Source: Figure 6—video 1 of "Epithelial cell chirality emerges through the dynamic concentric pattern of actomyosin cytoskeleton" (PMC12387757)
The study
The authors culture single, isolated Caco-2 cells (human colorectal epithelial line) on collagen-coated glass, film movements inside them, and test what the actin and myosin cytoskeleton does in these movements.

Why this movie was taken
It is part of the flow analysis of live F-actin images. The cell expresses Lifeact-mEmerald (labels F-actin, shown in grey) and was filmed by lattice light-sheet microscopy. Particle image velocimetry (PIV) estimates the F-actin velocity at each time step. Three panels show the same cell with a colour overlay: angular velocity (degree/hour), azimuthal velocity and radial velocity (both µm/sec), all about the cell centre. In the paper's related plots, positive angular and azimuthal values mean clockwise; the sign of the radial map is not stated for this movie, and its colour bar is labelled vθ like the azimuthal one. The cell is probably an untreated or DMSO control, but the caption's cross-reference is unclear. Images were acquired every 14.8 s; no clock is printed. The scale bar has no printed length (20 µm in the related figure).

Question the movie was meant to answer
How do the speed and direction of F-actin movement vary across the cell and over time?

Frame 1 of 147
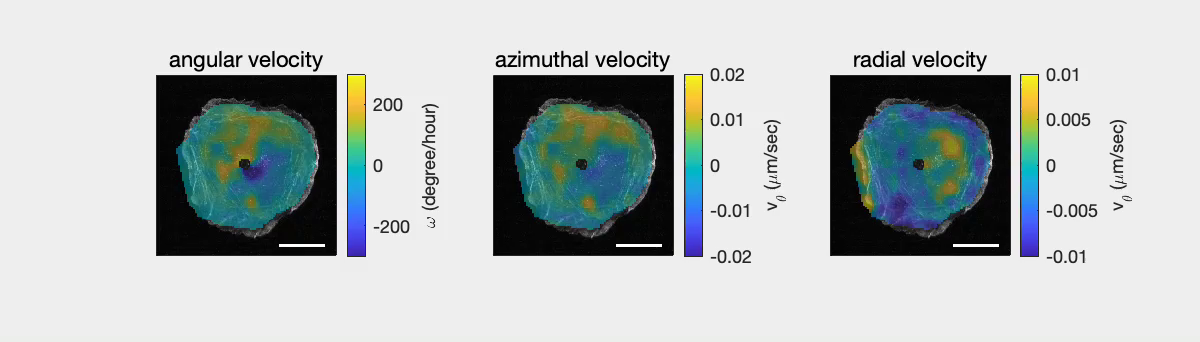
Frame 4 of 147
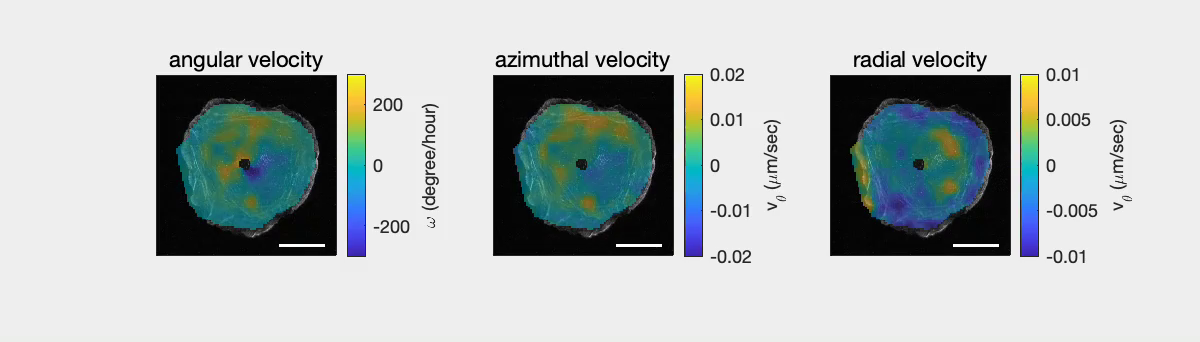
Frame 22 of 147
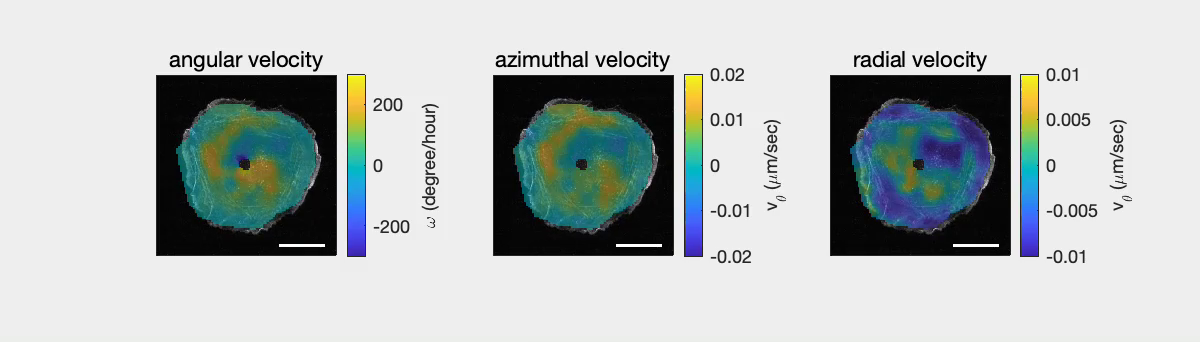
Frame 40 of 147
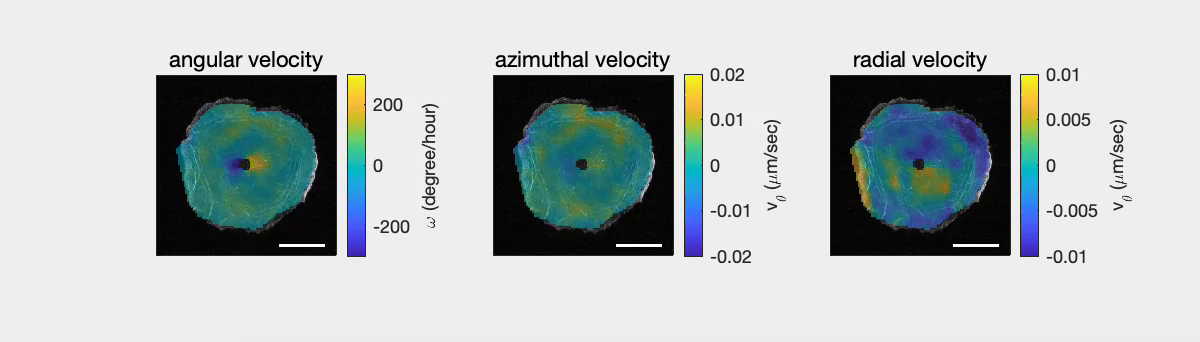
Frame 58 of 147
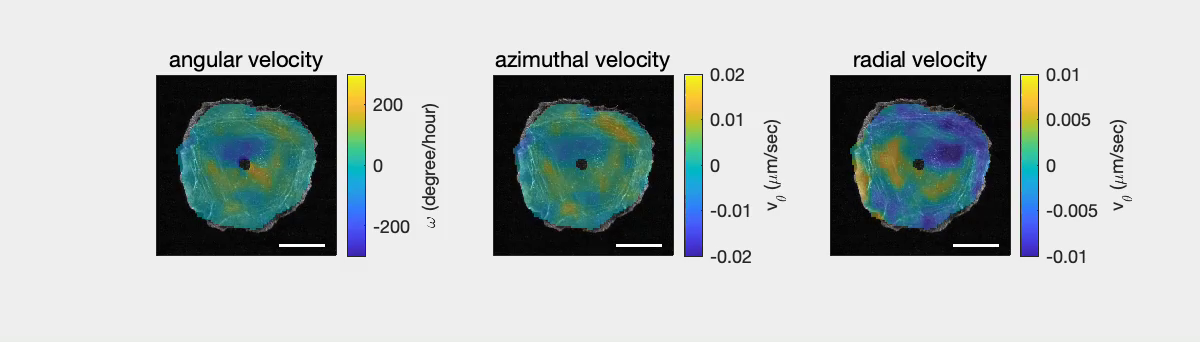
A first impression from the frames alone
A clockwise outer arc outlasts every change of the inner drift. Seen: the azimuthal map keeps clockwise values in the upper outer arc while the interior drifts one way, stalls, swirls clockwise, reverses and finally turns anticlockwise. The arc narrows and becomes patchy after about frame 136 but does not reverse as a whole. Inference: the chiral bias of this cell may sit mainly in one peripheral bundle system, with the whole-cell clockwise mean partly produced by that arc. Flow there follows the bundles, so myosin sliding along one polarised set of bundles could look chiral without any whole-cell chiral mechanism.

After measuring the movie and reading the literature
Clockwise arc is one strong ring segment
In one gut cell a stretch of actin near the upper edge keeps moving clockwise for the 12 minutes shown and carries a large share of the turning, but the rest of the actin ring also turns clockwise, so the stretch is best read as the strongest part of the ring the authors already describe.

What limits this result comes first. It rests on one cell, and my own flow measurement did not fully back the authors' maps.

The first reader saw that the upper outer arc of actin stays clockwise while the interior changes direction, and suspected that this bundle system makes the whole cell look chiral.

The observation is right. The 147 frames are 49 maps shown three times each, about 12 minutes. Decoding the colours gives consistent velocities. The arc is clockwise in 49 of 49 maps, 5.3 nm/s on average, while the interior is clockwise in 39 and ends anticlockwise. Neighbouring maps are strongly correlated, so there are far fewer independent samples.

The interpretation is partly supported. In the authors' maps the arc carries 38% of the clockwise flow on 17% of the area. Without it, the mean falls by a quarter but stays clockwise in 49 of 49 maps, as does the rest of the ring. Omitting any quarter of the cell keeps the sign, though barely in the weakest map.

I repeated the flow analysis on Video 5, which shows the same cell. It gives the arc about half or more of the flow. In the first 12 minutes the whole cell without the arc is not distinguishable from zero (0.11 nm/s in one plane, 0.39 in three; both intervals include zero). The rest of the ring itself is clockwise, 1.46 nm/s with an interval above zero. My measurement agrees only weakly with the authors' local values (correlation 0.27-0.28), and reads the core as mostly anticlockwise, so it cannot settle the matter.

Other cells favour a whole-ring bias. Two of two SMIFH2-treated cells move clockwise in 46 of 48 and 48 of 48 sector-by-time bins, and a mirrored control flips the sign. By eye, eight of eight published maps show clockwise rings with hot spots at different angles. These sets probably overlap.

The best reading is that the arc is the strongest segment of the actomyosin ring (about 75%). Its cause is untested: I measured neither filament polarity nor myosin.

The paper plots this arc in time-averaged maps (Figure 6A and supplement 1A) and attributes rotation to the ring, which it models as symmetric. I found no sector time courses. The nearest other paper I opened, PMC6432717, describes swirling driven by tilted radial bundles, a different mechanism. What is left as new is small: how unevenly one cell's ring turns. I withdraw the suggestion that the lead moves round the ring, because the change is within error.

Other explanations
1) First reader: the bias sits mainly in one peripheral bundle system. ~15%. For: 38% of integrated flow on 17% of area; 44-77% in my PIV, with wide intervals; without the arc my early whole-cell mean is not distinguishable from zero. Against: non-arc ring clockwise in 49/49 maps and in my three-plane PIV; arc removal keeps the authors' mean clockwise. The weaker part of the claim, that the mean is PARTLY produced by the arc, is supported.
2) Sliding along one polarised bundle with no whole-cell chiral mechanism: ~3%. It predicts arcs of either sense; hot spots are clockwise in 8 of 8 plotted cells (by eye). Polarity itself is untested.
3) Apparent azimuthal motion from tilted bundles moving inward: ~7% as main cause. Mean tilt 3-8 deg and perpendicular speed 1.6-4.0 nm/s would give at most ~0.6 nm/s (inference), against arc v_phi of 1.8-2.5 nm/s in six of eight blocks; in the last two blocks (0.7, 0.9) it could matter more. Motion along a bundle is poorly resolved by PIV.
4) Translation alone: not supported as sole cause, though it affects the right/lower-right ring.
5) Smoothing lengthens apparent persistence: yes, but does not set the sign.

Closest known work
PMC12387757 (opened; the source): same cell, same arc in time-averaged maps, ring-based chiral drive, axisymmetric model. Left as new: only the time course and share of one segment, in one cell. PMC6432717 (opened, passages; nearest other paper): on islands, tilting of radial bundles turns centripetal actin flow into a swirl, counter-clockwise in HFF and clockwise in latrunculin-treated keratinocytes. Same: cell-scale swirl of peripheral actin. Differs: radial-fibre mechanism, no persistent single arc in the passages read. PMC10942803 and PMC12867714: abstract openings only, not opened; organelle position, and myosin XI in vitro.

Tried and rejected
Arc as only source of the mean: against it in the authors' maps, unresolved for the whole cell in my PIV. Fading of the arc and hand-over to the lower left: suggested by checks, not supported by bootstrap, withdrawn. My earlier statement that the z=0 plane is nearly still was too strong: at 0-5 min the top sector there reads 2.3 nm/s and the 135-180 deg sector 1.4. Translation (18), colour decoding (13), repeated frames (12), tilt effect (20), centre error (40). Controls: known shift (-1.3, 0.7) px returned (-1.16, 0.67); mirror flipped sign. Searches (24, 25, 28-30) found no report of a persistent single arc. Not run: PIV on raw volumes, numerical decoding of the eight published maps, a second untreated cell's movie.

